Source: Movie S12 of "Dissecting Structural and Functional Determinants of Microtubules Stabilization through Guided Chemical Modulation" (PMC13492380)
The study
The authors make paclitaxel analogues modified at C7 and test how differently stabilized microtubules interact with motor proteins and Tau, in cells and with purified proteins.

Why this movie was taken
It is part of the single-molecule kinesin-1 assay; there are no cells. Biotinylated porcine brain microtubules, probably stabilized with GMPCPP (a nonhydrolysable GTP analogue), are fixed to a coverslip and seen as dark lines by interference reflection microscopy. Green is 1.08 nM human Kif5B(1-905)-EGFP, a constitutively active kinesin-1, in TIRF with 1 mM ATP at room temperature. Single panel; 300 ms exposures without delay; the printed clock runs from 0 to 1 min over 159 frames. Scale bar 5 µm.

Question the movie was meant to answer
How do single kinesin-1 motors behave on microtubules stabilized this way?

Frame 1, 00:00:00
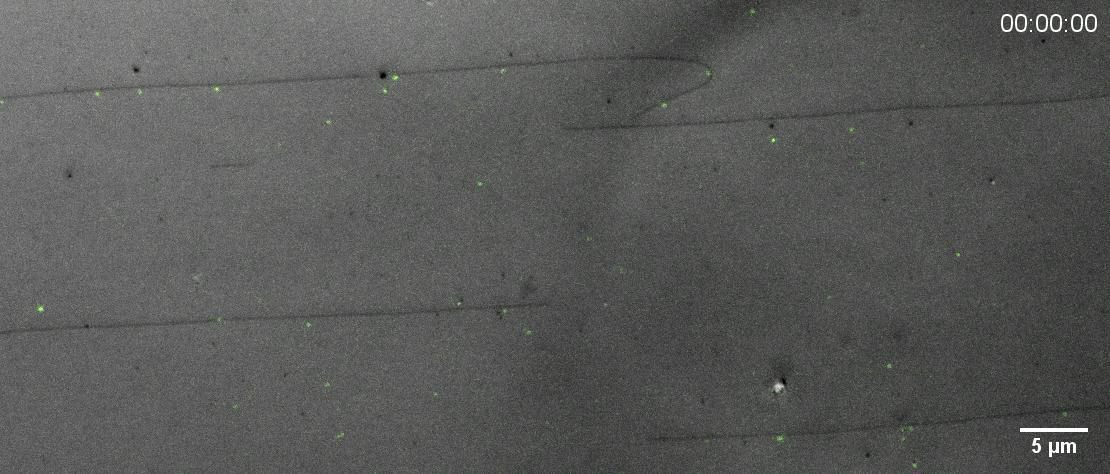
Single kinesin-1 motors are meeting microtubules fixed to glass, in a system stripped of cargo, MAPs and cellular regulation. Each Kif5B(1-905)-EGFP dimer should walk toward the microtubule plus end in 8-nm steps, hydrolysing one ATP per step, its two heads alternating so that one stays bound. In other assays with saturating ATP, such motors move at roughly 0.5-1 µm/s for about a micrometre before detaching. Stabilizers alter the tubulin lattice, GMPCPP by holding it in an expanded, GTP-like state, so the assay asks whether kinesin lands, steps and releases differently on it.

Here the motors are sparse, as expected at about 1 nM. Several separate EGFP spots lie along the long microtubules, slightly to one side of them, probably because the two channels are imperfectly aligned. Most of each lattice is unoccupied, so crowding should be slight. Other spots lie away from any visible microtubule and are probably motors stuck to the glass; the brightest may be small aggregates. The microtubules appear continuous, and one bends back sharply near its end without visibly breaking.

A single frame cannot separate walking motors from stalled ones, and polarity is unmarked, so only the direction of movement can suggest where the plus ends lie.

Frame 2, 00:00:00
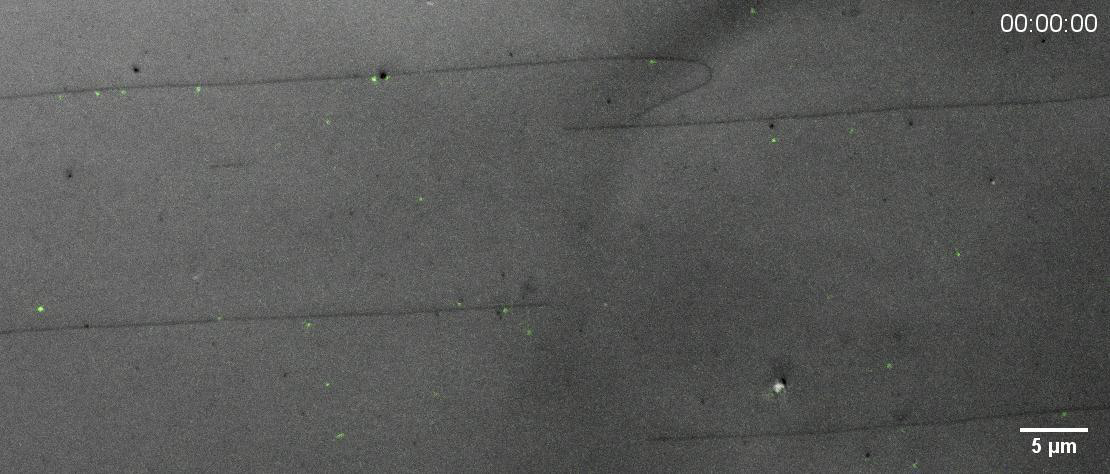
Motors on the upper microtubule appear to be walking. Three spots along its straight part reappear about 1.2-1.5 µm farther from the hairpin bend, while a neighbour on the same lattice holds still, so drift cannot explain it, and similar shifts in one direction fit processive, ATP-driven stepping better than diffusion. If these are the same motors, the plus end lies away from the bend. Kinesin-1 at 0.5-1 µm/s would need 1.5-3 s for such a shift, far longer than one 0.38 s camera interval, so some time is probably missing between these frames. The brightest motor seems to have passed the dark particle beside the microtubule, which suggests it did not block that motor's track. Two frames cannot exclude detachment and rebinding.

Not every motor moves: several along the lower-left microtubule also hold position, perhaps through inactive heads, lattice defects or glass contact. Spots at the bend and on the lower-right microtubule have disappeared, probably through detachment or bleaching, while a new one near the bend suggests a landing. Nearly half of the brighter spots are lost in this step, which also fits a hidden gap, but most off-track spots persist, supporting adsorption to the glass. The microtubules themselves are unchanged, so motors are exchanging on an intact, stable lattice.

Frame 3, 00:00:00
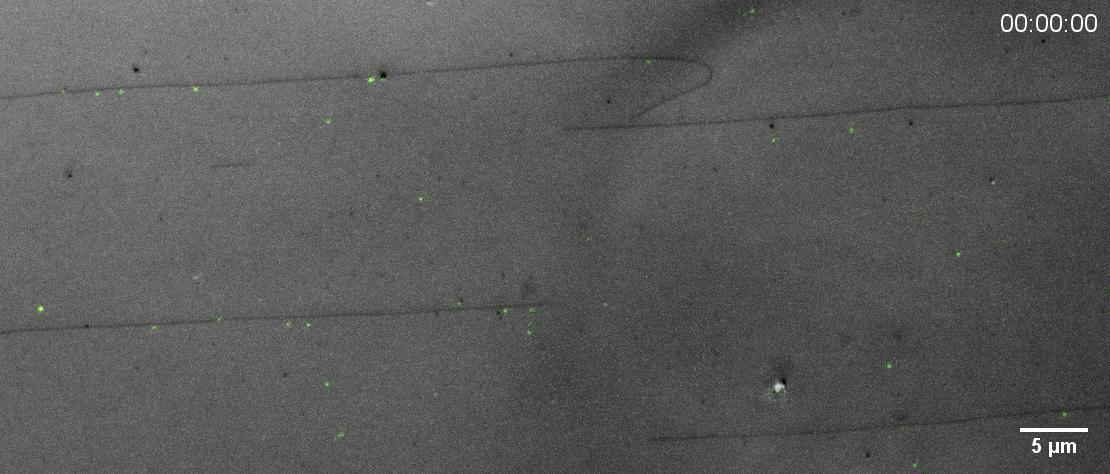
Several motors on the upper microtubule are walking processively, and the plus end probably lies away from the hairpin bend. Spots near the bend, beside the dark particle and farther along each advance about 0.2-0.3 µm that way, while a neighbour on the same lattice and the glass-bound spots stay put, so stage drift cannot explain the shift. If this is one camera interval (about 0.38 s), the speed is roughly 0.5-0.7 µm/s, or some 25-35 ATP-driven 8-nm steps, within the range known for kinesin-1.

At this pace the earlier 1.2-1.5 µm shifts, much the same for all three walkers, would need a little over 2 s, so they probably span unrecorded time rather than mismatched motors. The brightest motor has then walked past the particle, and a fainter one beside it is probably passing now.

Three new spots on the lower-left microtubule, one near its visible end, are probably fresh landings from solution. Its older spots hold still, so motile and stalled motors coexist.

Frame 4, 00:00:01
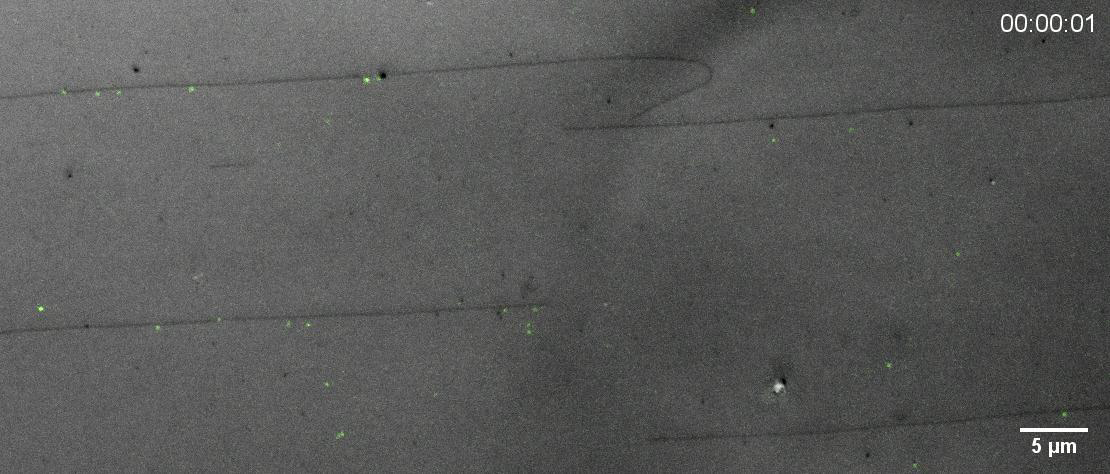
Kinesins on the two long left-hand microtubules are walking in opposite directions, so these filaments probably lie with opposite polarity. On the upper one, three motors advance about 0.2-0.3 µm away from the hairpin bend. On the lower-left one, two advance about 0.3 µm toward its visible end, which is therefore probably a plus end. Opposite shifts in one interval cannot come from stage drift. If this is one camera interval, the motors move at roughly 0.7 µm/s, or about 35 steps of 8 nm.

The fainter upper motor has emerged from beside the dark particle, its spacing to the brighter motor ahead almost unchanged, so the particle has not visibly slowed it.

Neighbours on both lattices remain still, pointing to differences between motors or binding sites rather than a lattice that blocks walking. The motor near the bend has gone, by detachment or bleaching. An off-track spot has also vanished, more likely bleached or released from the glass.

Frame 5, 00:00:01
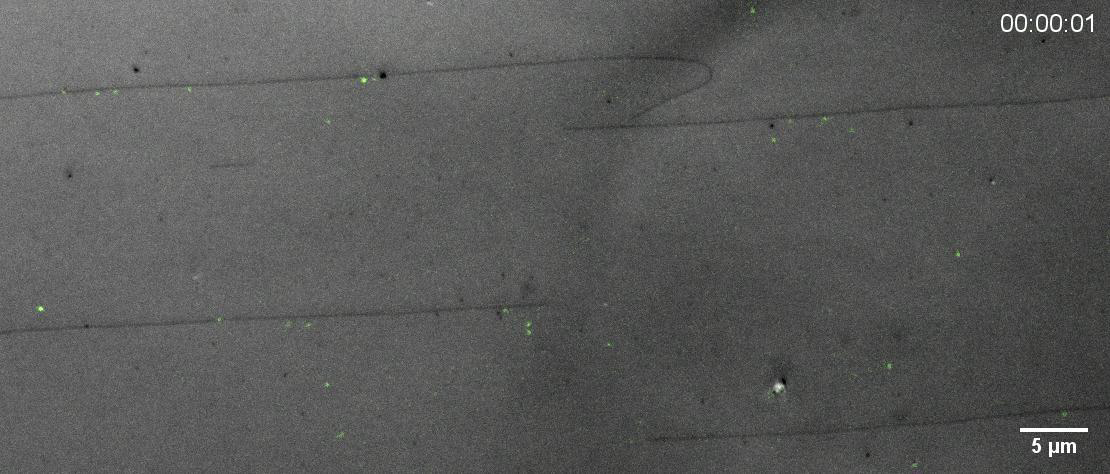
Kinesins on the upper microtubule keep walking away from the hairpin bend, supporting sustained ATP-driven stepping rather than back-and-forth diffusion. The bright motor beyond the dark particle and two farther along advance another 0.2-0.3 µm, roughly 0.5-0.8 µm/s if this is one camera interval. Others on the same lattice stay put. The fainter follower has clearly left the particle behind, and its gap to the leader may have narrowed, though it is too dim to show a real speed difference.

On the lower-left microtubule, the motor nearest the presumed plus end has almost disappeared, leaving at most a trace slightly closer to the end. It was still about 0.8 µm short, so it probably bleached or detached rather than walked off the tip. Another spot farther back has also vanished.

Two spots newly visible on the upper-right microtubule, one quite faint, are probably landings from solution; their direction is not yet known.

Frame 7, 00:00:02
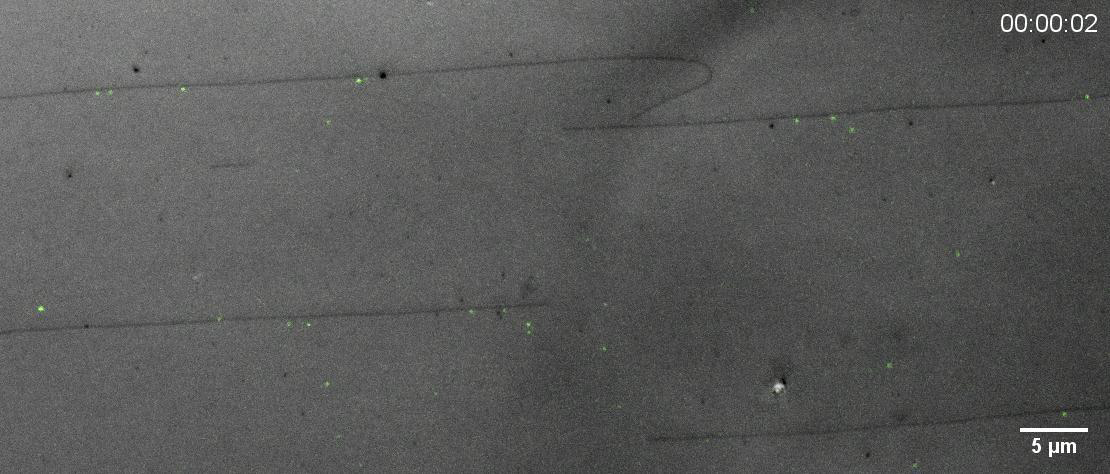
Kinesins on the upper-right microtubule are now walking too, so its plus end probably lies away from the end beside the hairpin. The two motors that had probably just landed advance about 0.4-0.7 µm over roughly 0.75 s (two camera intervals), or 0.6-0.9 µm/s. A third newcomer farther along has not visibly moved, and a spot just beside the filament also stays put, so drift cannot explain the shift.

On the upper-left microtubule, three motors continue away from the bend at a similar pace. One has closed to about 0.9 µm behind a stationary motor, which could become an obstacle if they share a protofilament. The leading spot has vanished, by detachment or bleaching.

A fresh arrival on the lower-left microtubule moves about 0.2 µm in one interval toward the presumed plus end, supporting that polarity, while its older neighbours stay stalled.

Beyond that end, an off-track spot shifts steadily by about 0.4 µm, perhaps walking on an unseen microtubule, though diffusion remains possible.

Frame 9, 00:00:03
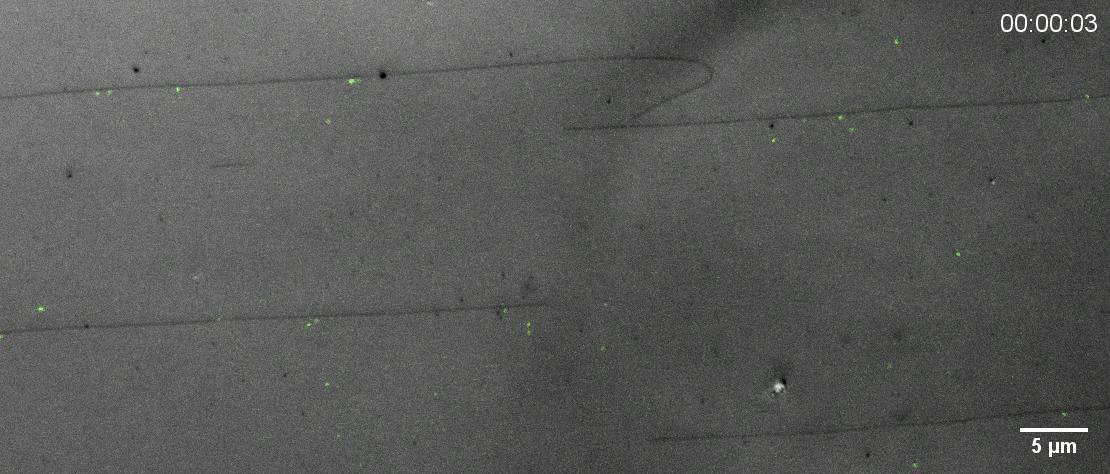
Kinesin runs are continuing on both upper microtubules, and some are ending. On the upper-left one, the bright motor beyond the dark particle advances about 0.5 µm and another about 0.4 µm in two intervals, roughly 0.5-0.7 µm/s. The motor that had been approaching a stationary one has itself almost stopped. The remaining gap, about 0.8-0.9 µm, is far longer than a kinesin, so direct collision is unlikely; a lattice defect or a paused head is more plausible.

On the upper-right microtubule, the leading motor covers another 0.5 µm, supporting the inferred polarity. Its follower first advances, then fades to at most a faint trace along the same path, which hints at EGFP bleaching rather than release, though detachment remains possible.

On the lower-left microtubule, two motors vanish well short of the presumed plus end, while one appears just ahead of a stalled motor, probably a landing. Two spots newly persisting away from the lattices are probably motors adsorbing to glass.

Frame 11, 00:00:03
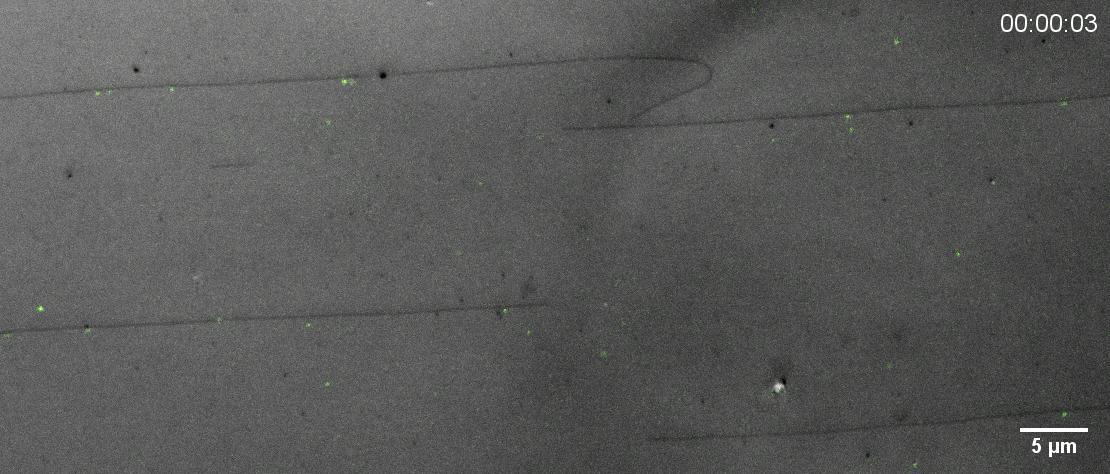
Kinesins are still stepping steadily, and new landings replace some of those lost. On the upper-left microtubule, the bright motor beyond the dark particle and another farther along each advance about 0.5 µm in two intervals, roughly 0.6-0.7 µm/s. The two motors ahead remain stationary, so the one that had nearly stopped has not resumed.

On the upper-right microtubule, the established walker covers another 0.5-0.6 µm and draws level with a stationary spot beside the filament without visibly slowing. A motor appears farther along and advances about 0.3 µm in the next interval, consistent with prompt stepping after landing. A nearby motor that had held still disappears, by release or bleaching.

On the lower-left microtubule, a motor entering the field advances about 0.5 µm toward the presumed plus end, further supporting that polarity. The recent arrival ahead of a stalled motor vanishes, so its visible binding was brief. A new spot appears beside a particle farther back. One of two glass-adsorbed spots near the plus end also disappears.

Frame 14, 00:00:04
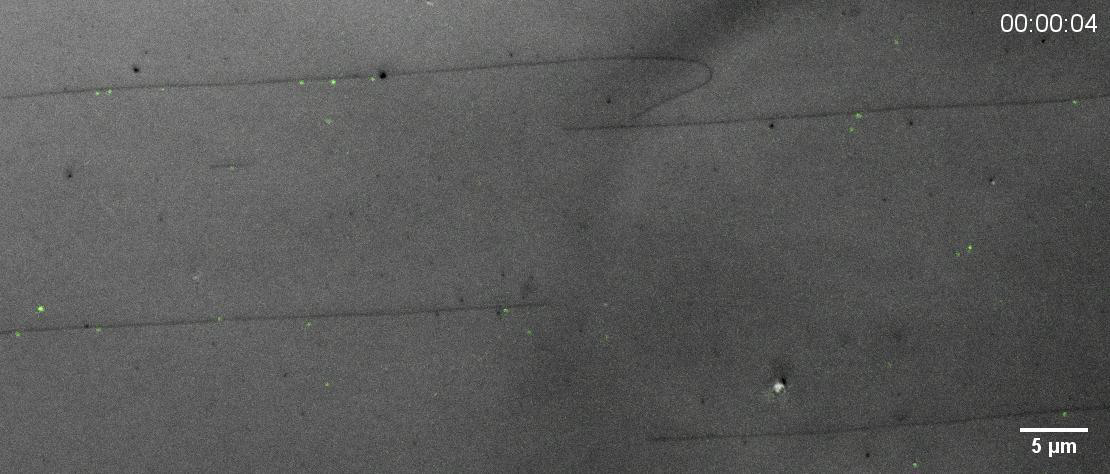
Kinesins on three microtubules keep walking at similar speeds, while binding sites refill within one camera interval. Over three intervals (about 1.1 s), the bright motor beyond the dark particle, both walkers on the upper-right microtubule and the motor that recently entered on the lower-left one each advance about 0.8 µm, roughly 0.7 µm/s or some 100 steps of 8 nm. Their smooth progress shows no obvious pausing. The upper-right walker has moved past the stationary spot beside the filament, so that spot did not block its track.

The spot beside the lower-left particle is also a walker: it has advanced about 0.8 µm toward the presumed plus end, while older neighbours stay stalled.

On the upper-left microtubule, the bright motor's faint follower vanishes, by bleaching or release. Two spots then appear together, one ahead of the bright motor and one beside the particle, probably landings. The two farthest motors remain still. A faint spot on the short filament below may be another landing.

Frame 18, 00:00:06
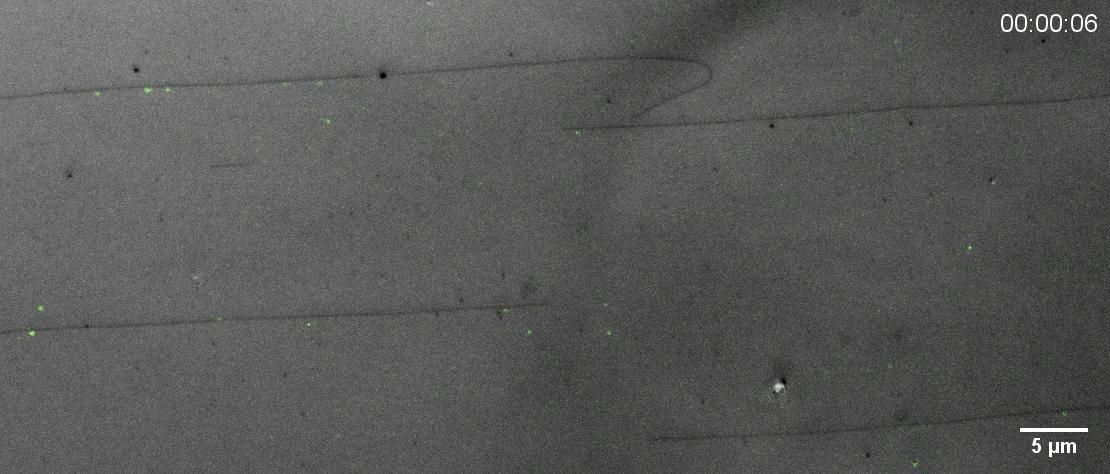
Kinesins keep up near-uniform plus-end-directed walking while others leave the lattice. Over four intervals (about 1.5 s), three motors on the upper-left microtubule advance 1.0-1.2 µm, roughly 0.7-0.8 µm/s. One is the recent arrival ahead of the bright motor, now a confirmed walker. The bright motor itself drops to about half its intensity in a step while keeping its pace, as if some of its EGFP bleached. The leading walker becomes brighter and broader, perhaps because another motor lands beside it, and a new spot appears behind it. One of the two stalled motors ahead is missing from the last frame, which is too brief to tell release from an EGFP blink; this walker is still almost 3 µm away, so it has not been displaced by collision.

On the upper-right microtubule, the main walker disappears, but a motor lands near the hairpin-side end and walks about 0.8 µm inward, strongly supporting this as the minus end.

On the lower-left one, the motor that entered the field covers another 1.2 µm, making its run over 2 µm. The walker that passed the particle advances about 0.8 µm, then vanishes. A bright glass-bound spot nearby dims abruptly but persists, suggesting partial EGFP bleaching.

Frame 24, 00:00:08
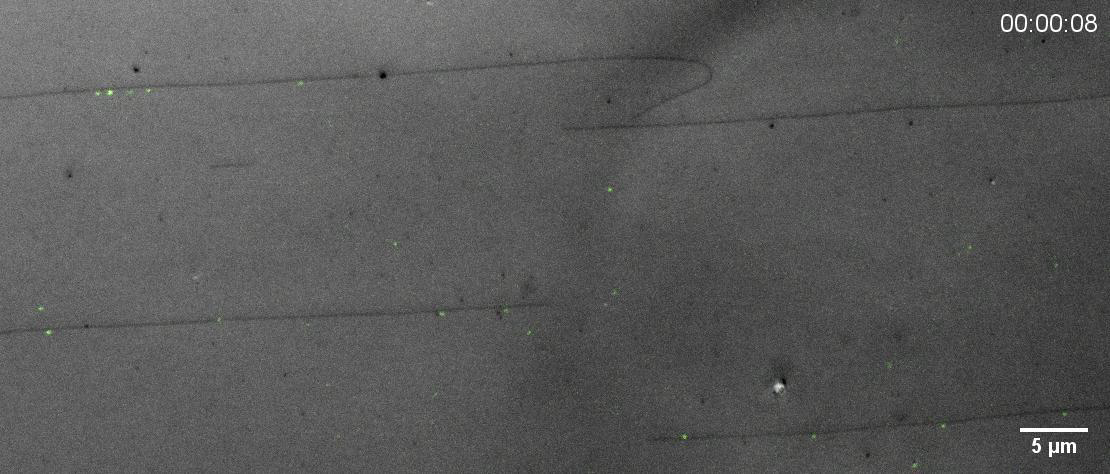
Kinesins keep walking toward the plus ends, while two motors on the upper-left lattice stay arrested about 0.9 µm apart. The stalled motor that was missing for a single frame is back in the same place, so its EGFP probably blinked and the same motor never left. A new arrival lands about 0.6 µm behind it and walks onto it, making this the brightest spot; whether the newcomer stops or passes is not yet clear. The leading walker did not make that bright spot: it loses its extra brightness and advances about 1.2 µm in 2.3 s, roughly 0.55 µm/s, with its follower close behind.

On the lower-right microtubule, a new motor lands and walks about 1.5 µm, at 0.7-0.8 µm/s, away from the visible end, which is therefore probably the minus end. Two more spots appear there.

On the lower-left one, the motor that entered the field adds 1.2 µm and then almost stops, for a run of about 3.5 µm, long for kinesin-1. The upper-right motor covers about 1.4 µm in all before detaching or bleaching.

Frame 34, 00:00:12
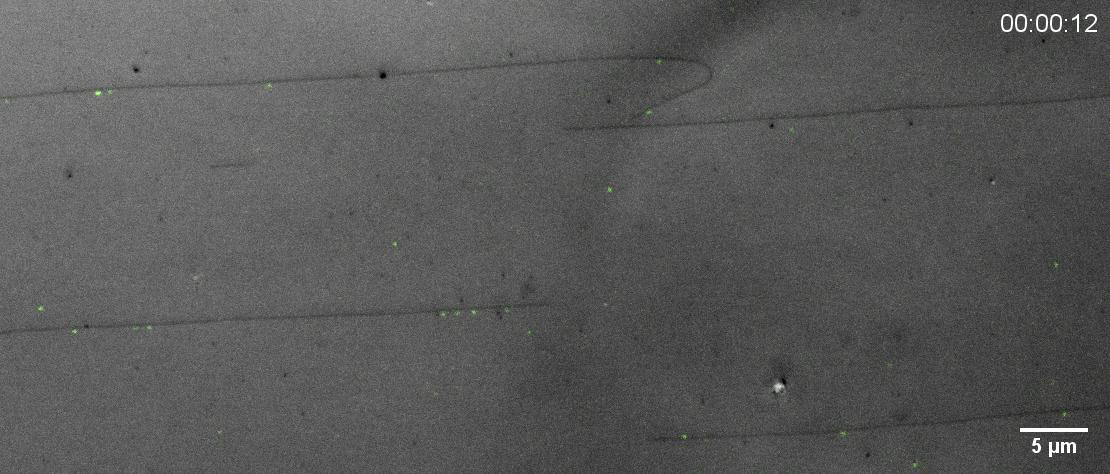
Kinesins keep walking at about 0.6-0.7 µm/s, and single motors on three microtubules cover 2 µm or more, some 250 steps, during the interval. On the lower-left one, the motor that entered the field nearly halts for about a second, then resumes and extends its run to more than 5 µm, so a pause need not end a run. Nearer the presumed plus end, another advances about 2.3 µm, while several spots appear elsewhere on that lattice, probably landings. On the upper-left one, the bright motor that passed the dark particle at the start has now walked over 9 µm without visibly stopping.

A motor appears at the base of the hairpin's folded arm and moves about 0.9 µm along it toward the bend. This direction agrees with traffic beyond the bend and suggests the arm's free end is the minus end.

The two long-stalled motors on the upper-left lattice slow traffic without blocking it. The arrival that had reached the rear one moves on and joins the front one, which brightens. A second walker pauses about a second at the rear one, then also reaches the front. A local defect, or the stalled motors themselves acting as obstacles, could cause such delays. Well beyond both, another motor walks on toward the plus end.

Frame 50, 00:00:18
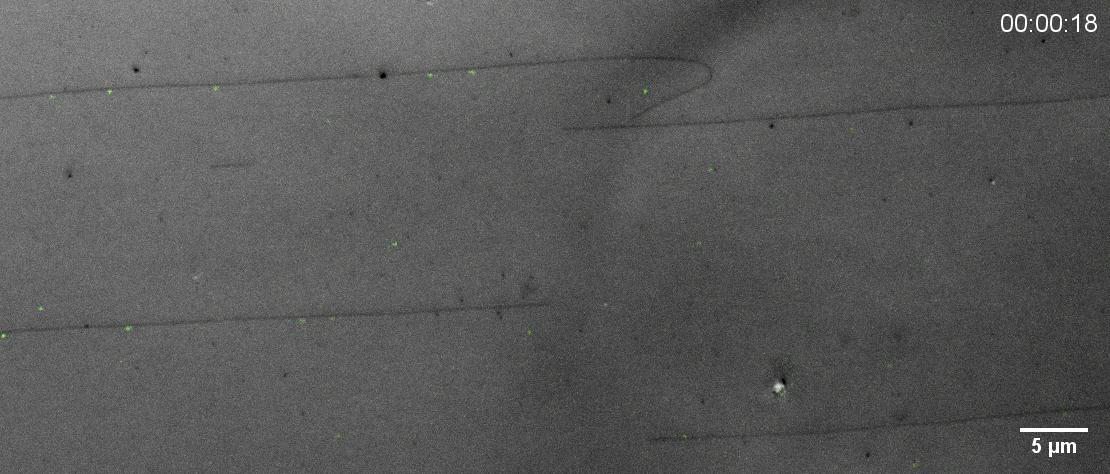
Kinesins keep walking toward the presumed plus ends, and one motor leaves the stalled pair on the upper-left microtubule. The brightened front spot splits: one part vanishes, while the other walks about 3 µm at roughly 0.6 µm/s. The walker is more likely the motor that had just arrived, pausing for about a second, than the long-stalled one restarting. The rear stalled motor stays still throughout.

The bright motor on this lattice adds about 4 µm, so its unbroken run now exceeds 13 µm, and the one that entered the field on the lower-left microtubule adds a similar distance for over 9 µm, moving past the particle without visibly slowing. Such distances, well over a thousand 8-nm steps, are far beyond the usual single kinesin-1 run of about 1 µm (PMC5347089), so several motors may be working together. Ahead on the lower-left, one motor catches a nearly paused one, making a brighter spot; a single spot walks on, then disappears.

Motors near the lower-left plus end disappear without building up at the tip, suggesting little end retention. The hairpin-arm walker advances another 1.7 µm but is lost before the bend. On the lower-right, a walker closes on a stationary motor and is no longer resolved. Motors on both right-hand microtubules are now few or faint, through release, bleaching or both.

